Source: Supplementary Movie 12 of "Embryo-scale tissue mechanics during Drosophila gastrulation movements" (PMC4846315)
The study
The authors film whole living Drosophila embryos with multiview light-sheet microscopy (MuVi-SPIM) during early gastrulation, the period when ventral tissue (the future mesoderm) is internalised. They use mutants, infrared-laser immobilisation of tissue and a computational model to ask how cell groups around the embryo take part.

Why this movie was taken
It is an unmanipulated wild-type embryo, paired with another wild-type embryo called abnormal, to examine the position of the ventral midline. Cell outlines are bright, most probably the membrane marker Gap43::mCherry used for such views. The three stacked panels appear to be flattened surface views: LL (left lateral, top), V (ventral, middle) and LR (right lateral, bottom). The anterior-posterior axis should run horizontally; which end is the head is not stated. The blue (LL) and green (LR) marks appear to be tracked positions; a red line drawn in V is presumably the predicted midline. No clock or scale bar is visible in the frames checked; the study typically recorded a data set every 15-20 s, but this file's frame interval is not stated.

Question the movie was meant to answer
Where is the ventral midline during internalisation, and how does its position relate to what the left and right lateral cells do?

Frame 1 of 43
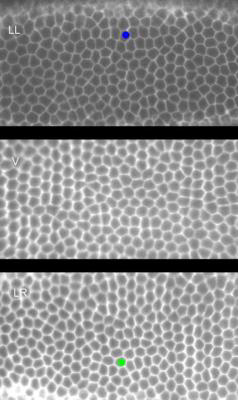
The embryo is a single-layered epithelium wrapped around yolk, built when membranes grow down between roughly 6,000 cortical nuclei. From earlier work, high nuclear Dorsal along the ventral side switches on Twist and Snail, which commit a band about 18 cells wide to mesoderm. Through Fog signalling and Rho1, these cells assemble pulsing actomyosin on their apical surfaces, constrict and fold inward. Adherens junctions link the cells, so the ventral pull is passed to the lateral ectoderm, whose cells stretch and move toward the ventral side. The midline, where the furrow closes, should therefore reflect the balance between the two flanks; following one tracked position on each side tests whether left and right yield equally.

At this moment that balance is undisturbed. The membrane marker, probably Gap43::mCherry, outlines ventral cells that are compact polygons much like the lateral ones, with no band of shrunken apices and no furrow. Mesoderm and ectoderm cannot yet be told apart by shape, so ventral contraction has not visibly begun, and no midline is drawn. The embryo is probably at late cellularisation or just before gastrulation, although a surface view cannot show how far the membranes have grown inward or whether myosin is already accumulating.

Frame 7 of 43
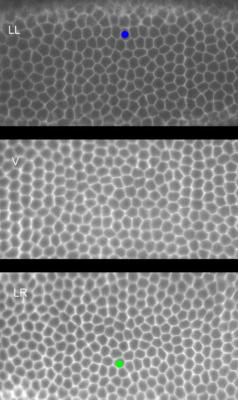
The epithelium stays close to mechanical balance, with no visible sign of mesoderm contraction. Ventral cells keep open, polygonal apices in much the same neighbour arrangement, and no strip of constricted cells or furrow marks the midline. The tracked positions on both flanks shift by only a fraction of a cell diameter, and neither moves toward the ventral side, so the lateral ectoderm is not yet visibly yielding to a ventral pull.

This fits an embryo finishing cellularisation. From other work, Fog signalling and apical myosin may already be building up before apices shrink, but a membrane marker cannot show this. Outlines dim by about a tenth in all three views alike, which points to bleaching, so it is not evidence that the cells have lost membrane or junctions.

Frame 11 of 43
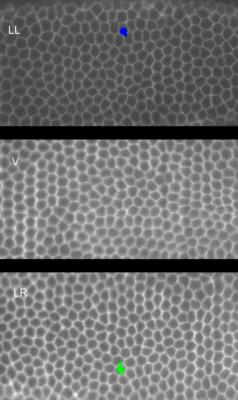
The mesoderm is just beginning to constrict, although no strip or furrow is obvious yet. Near the middle of the ventral view, apices toward one end have lost roughly a sixth of their area by the last frame, and those halfway along about a tenth, while cells farther from the midline shrink only slightly and the lagging end hardly changes more than they do. This is probably the first apical actomyosin acting on cells that still keep their neighbours.

Meanwhile both flanks drift as sheets. The tracked positions hold almost still at first, then move away from each other by about half a cell diameter, with their neighbours retained. If LL and LR face the ventral view along their facing edges, both move dorsally, opposite to the pull expected from a contracting mesoderm. A roll of the embryo would carry one flank ventrally and the other dorsally, so it does not explain this.

Whole-embryo light-sheet work describes such a flow before the furrow forms, with a ventral source and a dorsal sink, and ties it to stronger basal myosin on the dorsal side (PMC5843464). That is a likely cause here, but a surface membrane view cannot show basal myosin, and slight ventral flattening remains possible.

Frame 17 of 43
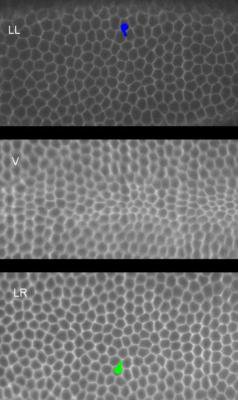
The mesoderm's constriction is now obvious. Near the middle of the ventral view, apices become smaller and shorter around the circumference, most strongly toward the end that began first and then along much of the axis. By the last frame they form an uneven strip of cells, many elongated along the anterior-posterior axis, with apices about a third to almost a half smaller than at the start except toward the lagging end. This is probably pulsed apical actomyosin shrinking the cells. In earlier work, tension is higher along the long axis than around the circumference (PMC9187723), which fits these shapes.

Cells flanking the strip lengthen toward it, so junctions appear to be passing the pull outward. The ventral view began only about 11 cells across, narrower than the roughly 18-cell mesoderm reported elsewhere (PMC11081494), so these stretched neighbours are probably mesoderm too, contracting less than the centre.

The pull has not visibly reached the tracked flanks: the left position creeps slightly farther dorsally, while the right shifts mainly along the axis. Stretch of nearer cells may be absorbing the strain. No furrow or midline mark is visible, but the strip gives a first rough estimate of where closure will occur. Blurring of ventral outlines could reflect surface flattening or altered sampling depth.

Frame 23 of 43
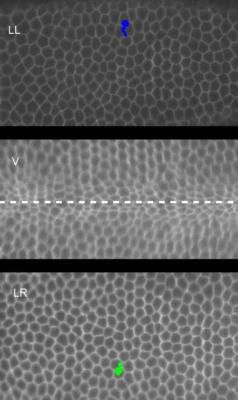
The mesoderm keeps constricting, and contraction spreads into the end that lagged. Apices there shrink over the interval, so the strip becomes more continuous along the axis. Neighbours do not shrink in step: a few apices stay open beside much smaller ones, as expected if separate actomyosin pulses ratchet each cell. Cells bordering the strip are drawn out around the circumference, especially toward the more constricted end, which suggests that junctions transmit the growing tension and these cells yield by stretching.

Farther out, the flanks still do not feed tissue ventrally. Cells around both tracked positions creep about a third of a cell diameter dorsally, if the views join as assumed, while the ventral cells bordering the strip move toward it. The tissue between must be lengthening, so stretch near the mesoderm is still absorbing its shortening. The right mark itself wavers, but the cells around it do not.

A dashed line, presumably the reference midline, now runs through the constricting band, but the band's smallest cells are not evenly distributed about it. No furrow is clear, so where the tissue will close remains untested. Blurred ventral outlines could reflect flattening or sampling depth.

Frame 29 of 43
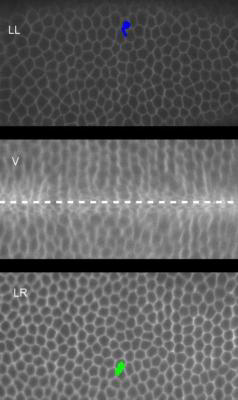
The mesoderm's contraction is now strong and coordinated enough to stretch tissue on both sides. Its central apices shrink into a narrow band where individual outlines can barely be resolved and membrane signal concentrates, probably because the same membrane is packed into less apical area. Neighbouring cells lengthen strongly around the circumference, most clearly in the later part of the interval, and this stretch now extends along both sides of the band. These probably include outer mesoderm cells, which in earlier work are stretched by the more strongly contracting centre.

The band now straddles the reference midline more evenly than before, as expected if left and right resistance are similar. Farther out, lateral cells remain compact polygons, but both flanks have stopped creeping dorsally and turned toward the ventral side, if the views join as assumed. The right yields first and further, by half to almost one cell diameter, against at most about half a cell on the left. The reversal while the band tightens suggests that near-ventral stretch no longer absorbs all the shortening. No open furrow is clear, so infolding itself cannot yet be confirmed.

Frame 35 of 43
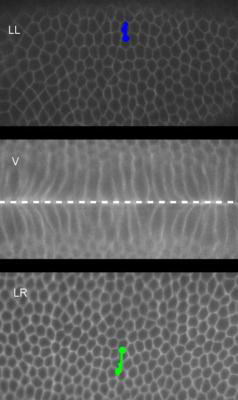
The mesoderm now appears to be folding inward, and both flanks yield. The central band narrows to a thin line and its membrane signal first intensifies, then largely fades. Constricted cells have probably packed together and sunk below the sampled surface, although the dashed line hides the furrow and no depth view confirms this. The remaining ventral cells become very long around the circumference, and their outlines bend and converge on the line: stretched neighbours, probably outer mesoderm, being drawn toward the fold.

Both tracked positions now move steadily ventrally, the left by a little over one cell diameter and the right by about one and a half. Lateral cells keep their neighbours and stay polygonal, lengthening only slightly around the circumference, so the ectoderm moves mainly as a sheet while most strain falls on cells near the fold. Similar left and right movement fits a closing line that coincides with the reference midline, as expected if resistance is roughly balanced. If that reference was aligned to the furrow, however, the match is not an independent test.

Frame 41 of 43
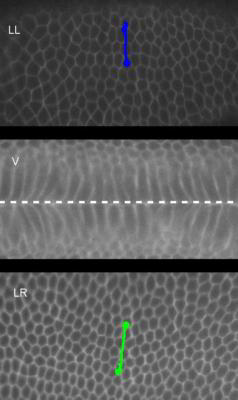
The mesoderm is now being internalised, and the ectoderm follows as a sheet from both sides. Each tracked flank position advances ventrally by about two cell diameters, more than in the previous interval, and compact polygonal cells enter both edges of the ventral view. Tissue converges on the midline without piling up at the surface, so cells must be passing into a fold; this strengthens the earlier inference of furrowing, although depth is still unseen.

The cells beside the fold remain long around the circumference and bend toward it, so the inward pull is probably still acting on them. On both flanks, lateral cells nearest the ventral side have enlarged, by about a quarter of their apical area since the band was tightening, and are slightly elongated the same way, while right cells farther dorsally keep their size. That gradient suits ectoderm being pulled by the mesoderm, as reported elsewhere (PMC11081494). An added ectodermal push, proposed from ablation and modelling (PMC9081377), is not excluded.

Since both flanks turned ventrally, the right has gained about two-thirds of a cell diameter on the left. Closure nevertheless stays on the reference line, as expected for roughly balanced resistance.

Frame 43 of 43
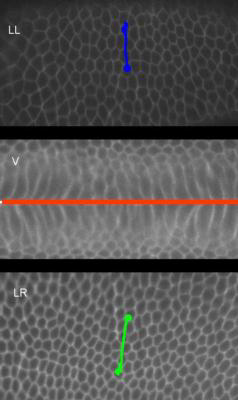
The mesoderm is still being internalised as the movie ends, and the ectoderm keeps replacing it at the surface. Both flanks continue ventrally without stalling, by roughly half a cell diameter each. More compact cells enter each edge of the ventral view, while the long, bent cells between them and the fold occupy less surface. These are probably outer mesoderm being drawn in, so closure is incomplete.

Right-lateral cells remain polygonal and largely keep their neighbours, so the ectoderm still travels mainly as a sheet. Movement alone cannot separate mesodermal pulling from lateral pushing.

A solid line, presumably the predicted midline, now lies where the dashed reference was, with the stretched cells converging on it from both sides. Midline closure thus accompanies similar movement of the two flanks, with the right still slightly ahead. The line hides the fold, and the two marks may not be independent.

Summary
The future mesoderm shrinks its apices, probably through pulsed actomyosin, and junctions pass this tension to neighbours that stretch and follow it inward. No clock is shown, so times are frame numbers. Through frame 7, ventral and lateral cells stayed compact polygons. By frame 11, apices near the ventral middle had begun to shrink toward one end, and by frame 17 an obvious strip ran along most of the axis. By frame 23, the band was more continuous and its neighbours lengthened around the circumference. Until then both flanks drifted dorsally, about one cell diameter in all. From 23 to 29 the band tightened and both flanks turned ventrally, the right more than the left. By frame 35, the band had become a thin line flanked by very long cells, probably outer mesoderm, and the flanks had moved a further one to one and a half cell diameters. They continued quickly, and by frame 43 compact ectoderm was entering both edges of the ventral view. Internalisation is inferred from this convergence, since depth is unseen and closure is incomplete.

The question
The movie answers partly. The constricting band was uneven about the reference line in frame 23, but stretched cells converged on that line from both sides in frames 35 and 43, where the solid line occupies the same position. From their most dorsal positions, left lateral cells moved ventrally by about four cell diameters and right ones by almost five. Closure near the reference line therefore fits roughly balanced flank movement. The abnormal wild-type embryo filmed for comparison (Supplementary Movie 13) gives the contrast: near one end, the right flank hardly advanced while the left moved far, and the furrow there closed off its dashed line, displaced toward the flank that stayed behind. Together they suggest that the midline settles where left and right displacements balance. This is still correlation from two embryos: here the line hides the fold, one position per side was marked, and the reference may have been aligned to the furrow.

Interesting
First, both flanks drifted dorsally before and during early constriction, reversing only near frame 23. A smaller dorsal shift precedes ventral movement on both sides of the abnormal embryo too. A flow with a ventral source and dorsal sink, tied to dorsal basal myosin, is reported before furrowing (PMC5843464) and could explain it; slight ventral flattening could too. I am confident of the motion and unsure of its origin. Imaging basal myosin with cell tracks around the whole circumference, including in mutants lacking Twist and Snail, would test it.

Second, the flanks moved ventrally only after most constriction had happened, slowly from 23 to 29 and fast from about 31. Nearby cells may first absorb the strain, with folding later drawing in the ectoderm, or a lateral push may help. Elsewhere, ectoderm is reported to be stretched by the mesoderm (PMC11081494), and also to show signs of compression shortly before invagination (PMC9081377). Here the lateral cells nearest the ventral side enlarged by about a quarter as they moved, which favours pulling at that stage. Laser cuts between mesoderm and ectoderm at each stage, with cross-sections, could separate these.

Third, in frames 35 and 43 the stretched cells fan out, their midline ends apparently displaced toward the nearer pole. The mesoderm may be lengthening along the axis as it folds. My confidence is low, because flattening a curved surface could bend outlines. Tracking both ends of each cell in unprojected 3D data would tell.

